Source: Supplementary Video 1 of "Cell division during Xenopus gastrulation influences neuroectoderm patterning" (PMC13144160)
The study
The authors ask what role cell division plays in Xenopus laevis gastrulation and in forming the neural plate and dorsal mesoderm. They block division with drugs in some embryos, and film nuclei in untreated transgenic embryos and explants.

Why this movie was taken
It is the low-magnification overview of a whole, untreated, living embryo. The transgenic line carries CMV:hist2h2be-GFP, a histone fusion that labels nuclei and chromosomes, and also CMV:mRFP; GFP was excited at 488 nm and is shown in grey. Single panel, light-sheet microscope, listed as 10x, dorsal view, animal pole up and vegetal pole down, from stage 10.5 to stage 15. Outer layers of the ectoderm are captured but deep layers are not. The methods give one image every 3 min for 10 h (200 frames); no clock or scale bar is visible in the two frames seen. The file has no caption of its own; it was matched by file number and the whole-embryo view.

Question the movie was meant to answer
How do the cells at the embryo's dorsal surface move and behave over this period, and do any divide?

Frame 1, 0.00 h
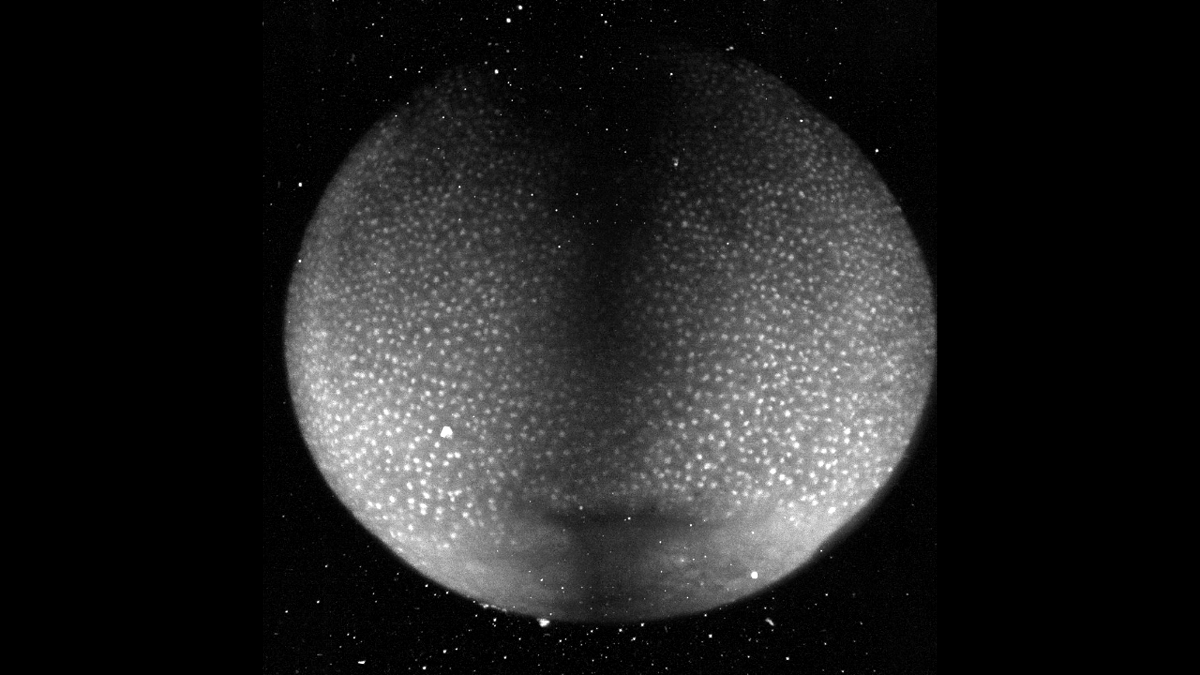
The dorsal side of this early gastrula is covered by a superficial epithelium, whose histone-GFP-labelled nuclei form the dense field of bright dots. Toward the animal pole it is prospective neural and epidermal ectoderm; nearer the vegetal pole it grades into the marginal zone. From other work, gastrulation here combines epiboly, which spreads the ectoderm vegetally, involution, which rolls the marginal zone inward over the blastopore lip, and convergent extension, in which deep cells intercalate mediolaterally to narrow and lengthen the dorsal mesoderm and neural tissue. Those deep cells lie out of view, so the surface nuclei report their own movements and only indirectly the forces beneath.

At present the dorsal lip appears to have formed: a short, dark transverse groove, probably made by constricting bottle cells, lies where the nuclear field ends. Below it the large, yolky vegetal endoderm is still widely exposed and shows diffuse signal with few resolvable nuclei, so closure has far to go. No neural folds are visible. The dim midline probably reflects uneven illumination or pigment, not missing cells.

The experiment asks how this sheet moves and whether its cells divide meanwhile. Most nuclei look like compact interphase dots, but a single frame at this scale cannot exclude mitoses.

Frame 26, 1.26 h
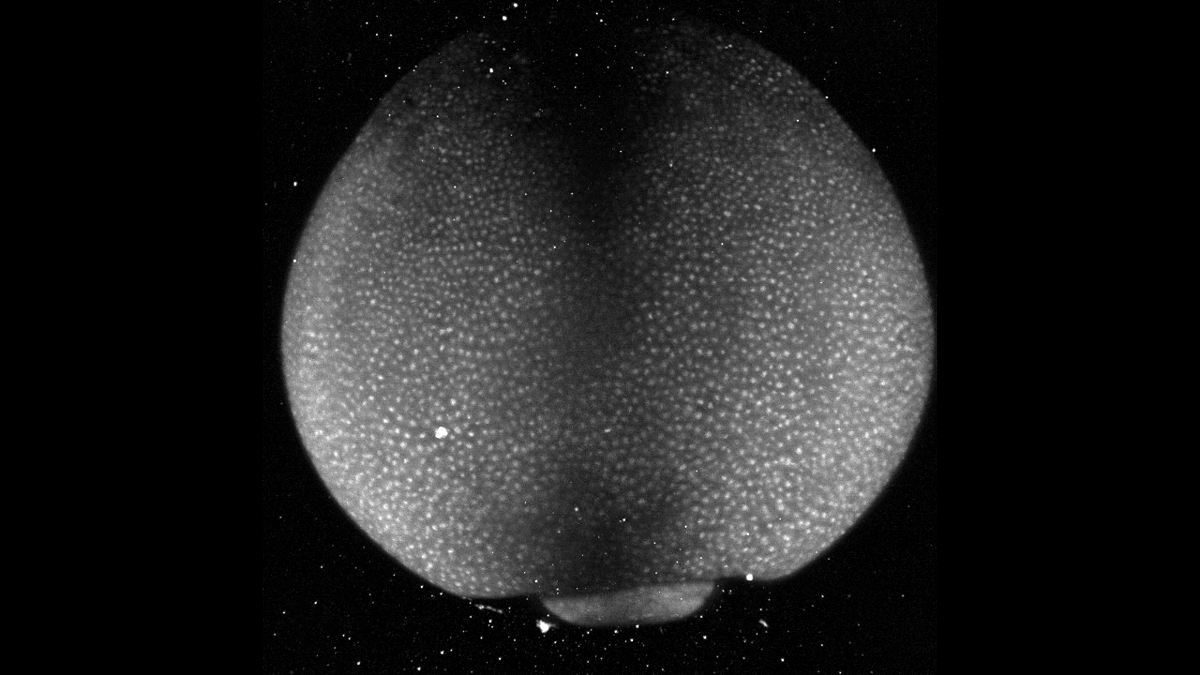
The marginal zone is closing over the yolky endoderm. The dorsal lip advances vegetally, and its groove extends around the lateral margins by about 0.6 h, leaving the once broad endoderm as a bulging yolk plug that keeps narrowing. Lip advance looks fastest at first, though curvature toward the embryo's edge foreshortens later movement.

The histone-GFP field follows the lip as a continuous sheet. Posterior midline nuclei travel vegetally by roughly a quarter of the embryo's width, faster than those nearer the animal pole, so the sheet lengthens along this axis with almost no mediolateral narrowing. That pattern fits epiboly feeding ectoderm toward the lip; involution and deep convergent extension probably pull from beneath, out of view.

The surface cells also divide. Many nuclei brighten, condense to a thin bar for one to three frames, then give way to two fainter spots set across the bar's axis, as chromosomes separating from a metaphase plate would. By 0.9 h tracked flank patches hold 1.5 to 1.7 times as many nuclei while their visible area grows by 1.4 to 1.5 times, so division probably supplies much of the sheet's expansion. A bar near the midline turns by about a right angle between 1.21 and 1.26 h; in other work, metaphase spindles of this epithelium rotate within its plane until anaphase (PMC3332010).

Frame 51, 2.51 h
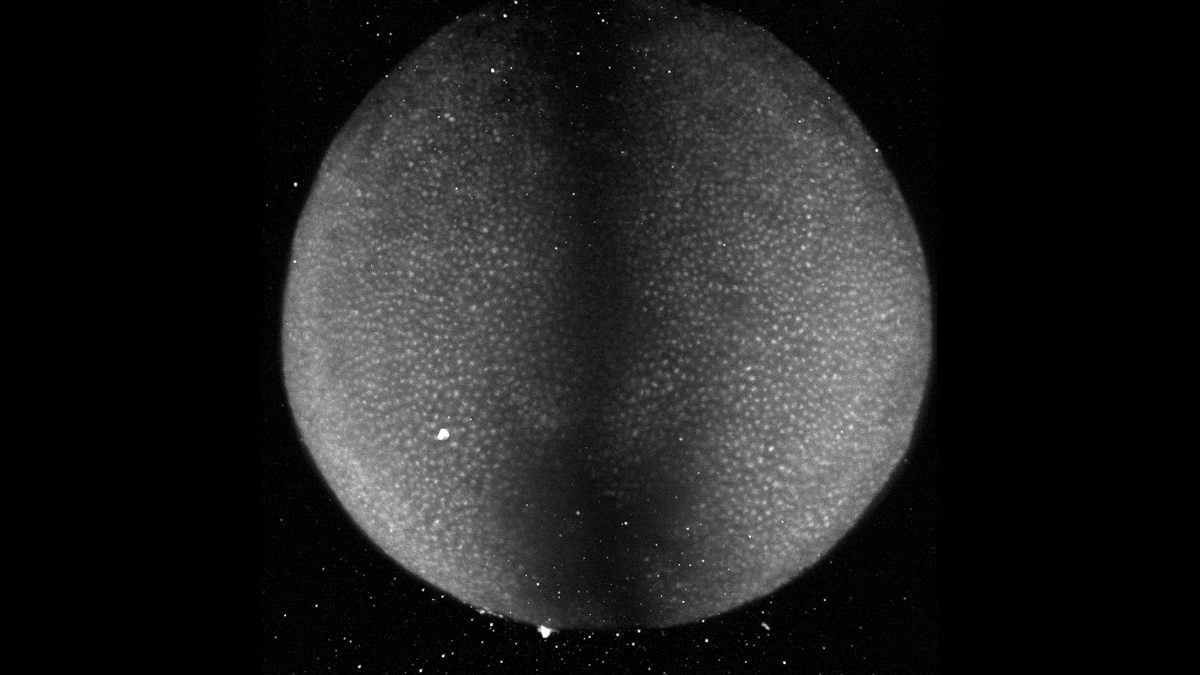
The blastopore lip finishes its visible closure while the dorsal surface begins to converge and reverse direction. The yolk plug narrows through 1.66 h and is gone from this view by 1.91 h, when superficial ectoderm reaches the vegetal edge. Full closure cannot be judged, because the lip may simply lie around the curve.

Midline nuclei now stop moving vegetally and drift toward the animal pole, whereas flank nuclei keep moving vegetally and, near the blastopore, sharply toward the midline from both sides. Rotation of the whole embryo cannot produce opposite movements on midline and flank. Convergence around the closing blastopore with extension along the midline fits better; the intercalating deep cells that probably drive it lie out of view. Along the posterior midline a broad dark zone grows, then patches of nuclei reappear within it, so the sheet probably persists there under shadow or out of focus.

Cell division continues. The plate seen near the midline at 1.26 h disappears by the next frame, leaving two faint spots across its long axis. More than 200 similar bars vanish in this way over the first 2.5 h; individual pairs are often faint, but averaged together they leave two spots at right angles to the bar. By 2.26 h tracked flank patches hold about twice their starting number of nuclei, with most of the increase before 1.4 h. Smaller, finer nuclei are what such divisions would leave. No neural folds are visible.

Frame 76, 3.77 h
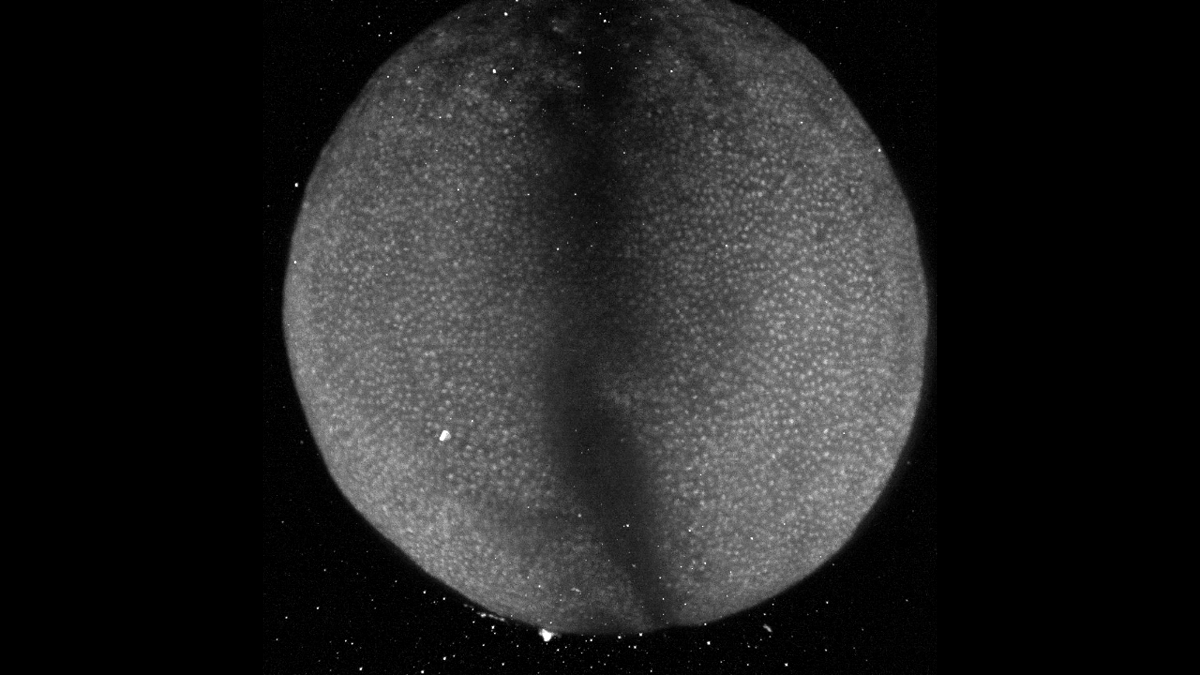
The dorsal ectoderm converges toward the midline and extends along it. Midline nuclei stream toward the animal pole, fastest around 3.0 to 3.5 h and by roughly 15% of the embryo's width over the interval, while flank nuclei near the posterior margin move inward and lag or still move vegetally. Mediolateral narrowing of the posterior surface doubles from about 12% to 21% per hour, with axial lengthening steady near 24% per hour. In other work, intercalation lengthens the posterior neural plate and passively pushes the anterior plate forward (PMC9340557); the same probably applies here, though the surface nuclei show only tissue strain and a sideways drift suggests some rotation as well.

Nuclei reappear across much of the broad posterior shadow, mostly by 3.1 h, leaving a narrower, oblique midline band. This supports shadow over missing cells, and the band's changing shape and tilt argue against a purely fixed illumination seam; the surface beneath is changing curvature. From about 3.4 h the anterior surface becomes mottled, perhaps from local unevenness.

Nuclei look fine and closely packed, but density in tracked flank patches is little higher than at 2 h, so most crowding had already appeared with the earlier divisions. Bright bars still appear and vanish at a falling rate, yet they no longer leave a clear average pair. Division probably continues but is not demonstrated in this interval. Neural folds remain absent.

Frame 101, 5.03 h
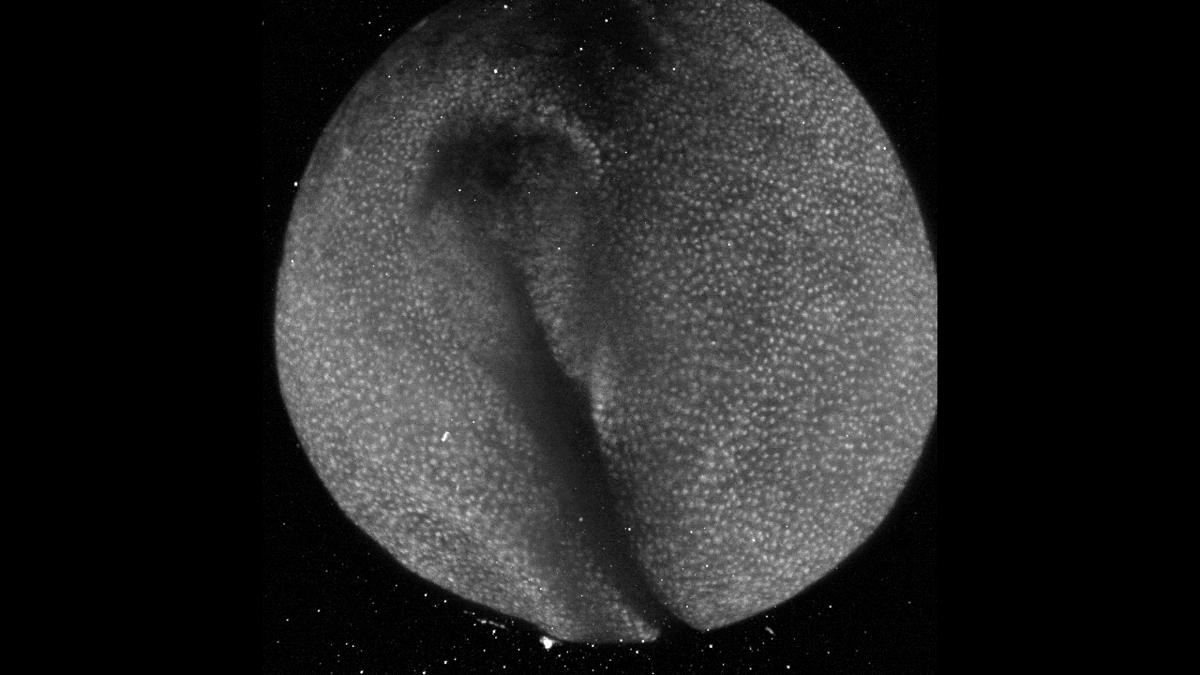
The dorsal ectoderm is becoming a neural plate with visible relief. The posterior midline depression first broadens, by 4.4 to 4.6 h, then narrows into a sharp-edged oblique trough that notches the embryo's posterior outline. By 4.82 h an arc of crowded nuclei encloses a dark hollow anteriorly, probably the early anterior neural ridge. Both persist at 5.03 h. The outline notch suggests that the earlier midline shadow increasingly reflected a real groove, though uneven illumination may still exaggerate it.

Surface convergence is now at its strongest: the posterior region narrows mediolaterally at about 40 to 50% per hour, with nuclei on both flanks moving inward, while axial lengthening slows. From other work, convergent extension of the posterior plate comes first and apical constriction of the whole plate follows, driving the fast phase of folding (PMC9340557). Quicker narrowing with less lengthening would fit that change, but part of it is surface tilting into the trough, and cell shapes are not visible. The steady sideways drift of the midline could also reflect embryo rotation.

Lateral to the trough, surface nuclei become more widely spaced from about 4.4 h. A tracked flank patch enlarges by about 20% while gaining few nuclei, so the ectoderm is probably stretched toward the midline without compensating division. Bars that vanish become rarer and leave no clear pairs.

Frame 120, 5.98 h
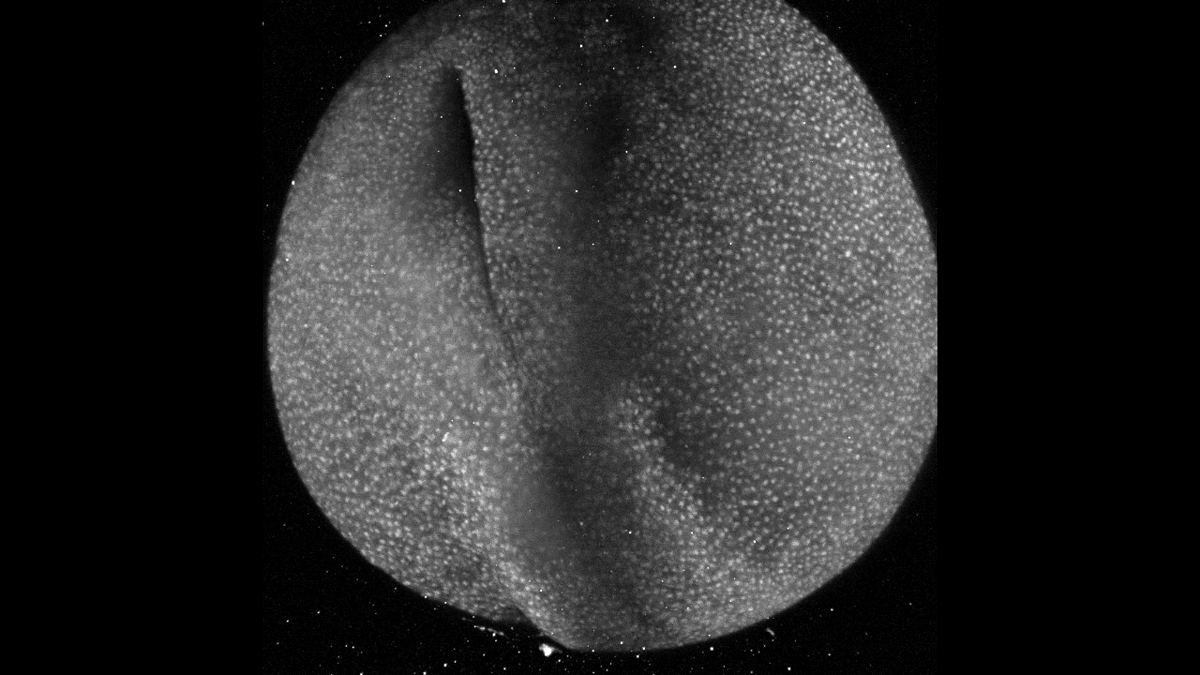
The neural folds are rising and coming together over the neural plate, so its inner surface is passing out of sight. At 5.03 to 5.18 h one fold still exposes a sloping inner face with crowded, streaked nuclei, probably tall wedge-shaped neural cells. By 5.53 h a sharp rim of nuclei replaces that face. The posterior trough becomes a shallow surface with nuclei, while the wide anterior hollow narrows to a slit, apparently closing from the trunk forward. The streaming is quickest to about 5.5 h, then the slit narrows steadily. Apposition is likely posteriorly; fusion cannot be seen.

Apical constriction probably bends the plate and pulls the surrounding surface ectoderm in after it; in other work this ectoderm moves passively and does not push the folds (PMC9340557). The flanks fit that here: a tracked patch keeps spreading toward the midline until about 5.3 h while its number of nuclei does not rise. Embryo rotation may also shift the slit. This looks more advanced than the listed stage 15, so staging or timing may differ.

From 5.5 h, paired nuclear-rich ridges emerge posteriorly, perhaps over axial or somitic tissue. A short bright bar lateral to the posterior midline stays fixed while the tissue moves, so it is not a metaphase plate; no division is resolved.

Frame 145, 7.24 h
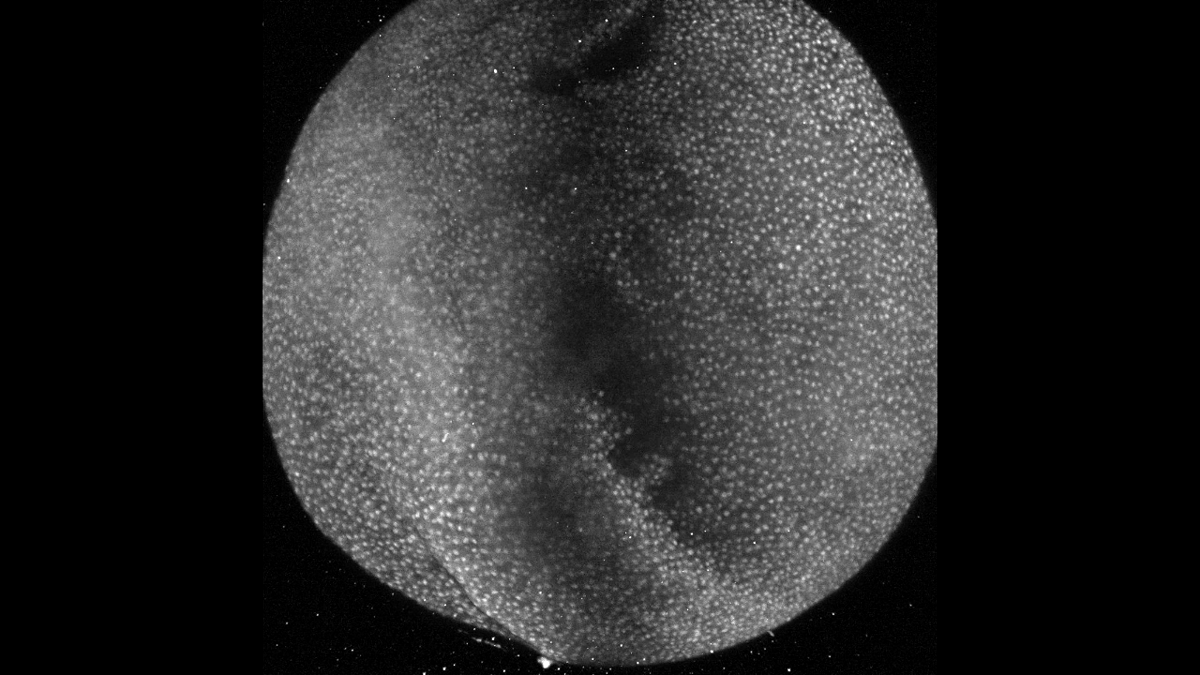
The anterior neural folds complete visible closure, bringing a continuous ectodermal sheet over the dorsal side. Their slit narrows steadily to a faint seam by 6.83 h and is no longer distinguishable by 7.04 h, with nuclei on both sides and across its former position. Slight anterior and lateral drift suggests some embryo rotation, but the seam fades while its site is still in view. In other work, apposed folds fuse, leaving epidermis over a separate neural tube; that remodelling is probable here, but the tube lies too deep to see.

Relief now develops elsewhere. One posterior ridge sharpens, and a small knob of nuclei emerges beside it at 6.83 to 7.04 h. A hollow opens near the anterior end from 6.63 h, later bordered by a strip of nuclei. Growing axial or head tissues may be lifting the ectoderm, although shadows from the ridges could exaggerate these shapes. Nuclei move largely as a coherent sheet, and no separating chromosomes are resolved.

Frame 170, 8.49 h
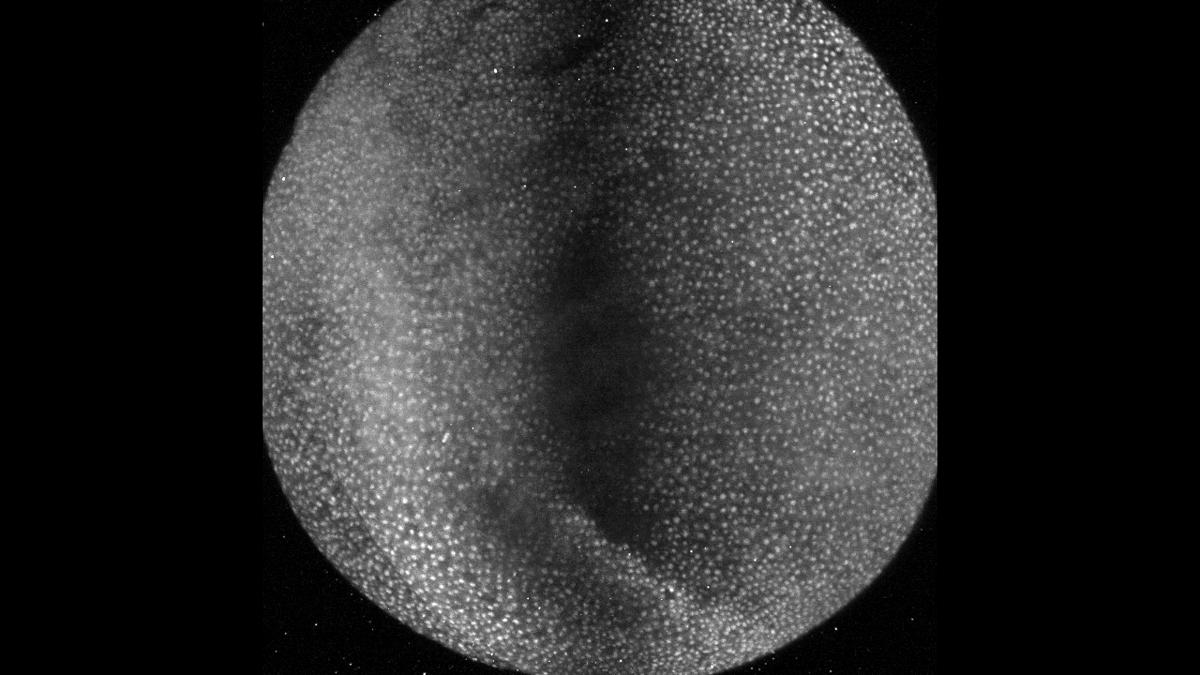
The dorsal surface stays covered by a continuous ectoderm while the embryo swells and its posterior relief flattens. The outline moves outward on both flanks and around the tail at once, continuing an enlargement that now reaches beyond the field. Drift or rotation cannot enlarge every visible side, and axial elongation alone would not widen the flanks; filling of internal cavities is a probable cause. In other work, archenteron fluid accumulates through neurula stages before it is expelled (PMC10182286).

The front of the nuclear-rich posterior ridge recedes fairly steadily, but the nuclei there barely move toward the tail; they shift mainly sideways, past the fixed bright bar. The ridge is therefore probably flattening from its front as the sheet is smoothed, not being carried posteriorly by elongating axial tissue. The oblique crease on the nearby flank moves outward and softens, as smoothing by swelling would also predict, with a little rotation adding the sideways shift.

The small knob of nuclei fades between 8.09 and 8.29 h and the anterior hollow thins to a faint crescent. This weakens my earlier idea that growing tissue was lifting the ectoderm there; transient folds or shadowed relief now fit better.

The midline dark zone lengthens and widens with gradual edges, which suggests shadow or lost focus rather than reopening of the neural folds. Flank nuclei remain compact and move together, and no bar is seen to resolve into a pair.

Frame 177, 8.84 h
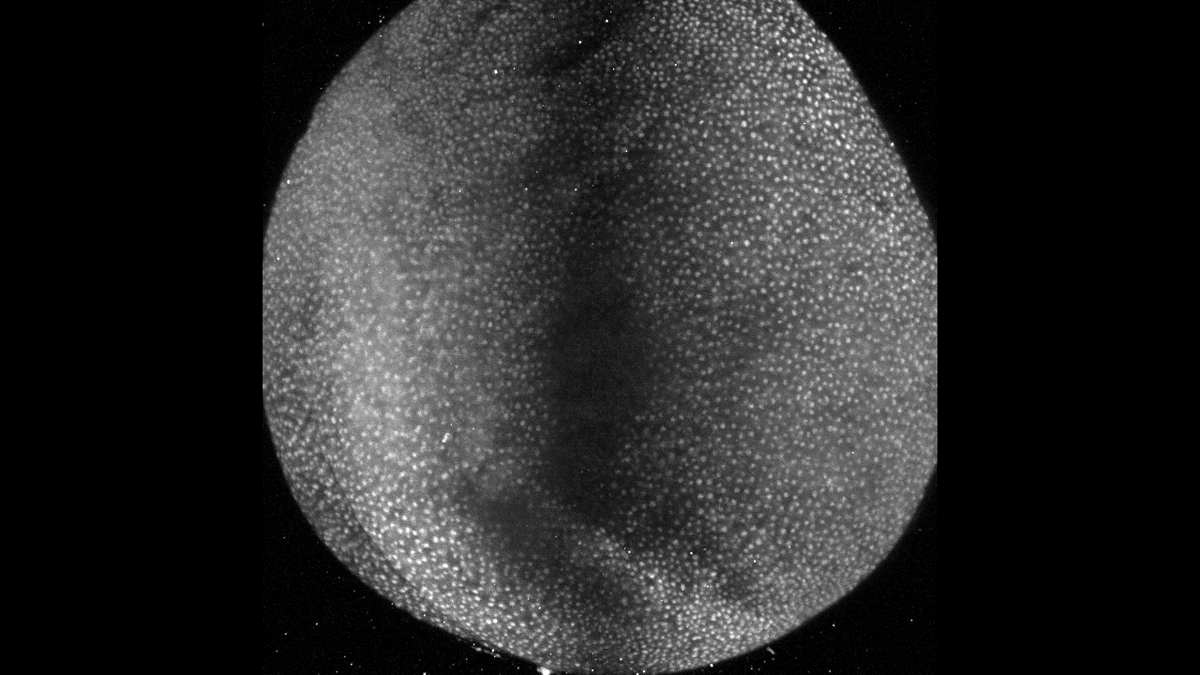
The embryo stops swelling and begins to shrink, while its ectoderm stays continuous. From about 8.64 h the anterior flank on one side loses its convex curve and is nearly straight by 8.84 h; the other flank and the posterior outline start to draw in as well, and the visible area falls by about 4% after hours of steady enlargement. Nuclei near the flattening edge shift inward together and crowd, as expected if the sheet slackens or tilts out of view, so the crowding is not evidence of division.

A loss within minutes and on several sides is too fast for growth and does not fit elongation. Loss of fluid from an internal cavity is the likeliest cause. In other work, Xenopus embryos expel archenteron fluid through the blastopore after about stage 20 and the archenteron collapses (PMC10182286); the blastopore is out of view, so an outflow cannot be seen here. Rotation, or pressure from the membrane or mount, may add to the asymmetry.

The posterior ridge breaks into softer relief while the nuclei around it move slightly toward the animal pole, so it is flattening, not travelling to the tail. The crease on the opposite flank sharpens again, as a slackening sheet would fold. Nuclei reappear in the anterior part of the midline dark zone, further supporting shadow or lost focus over reopened folds. No separating chromosomes are resolved.

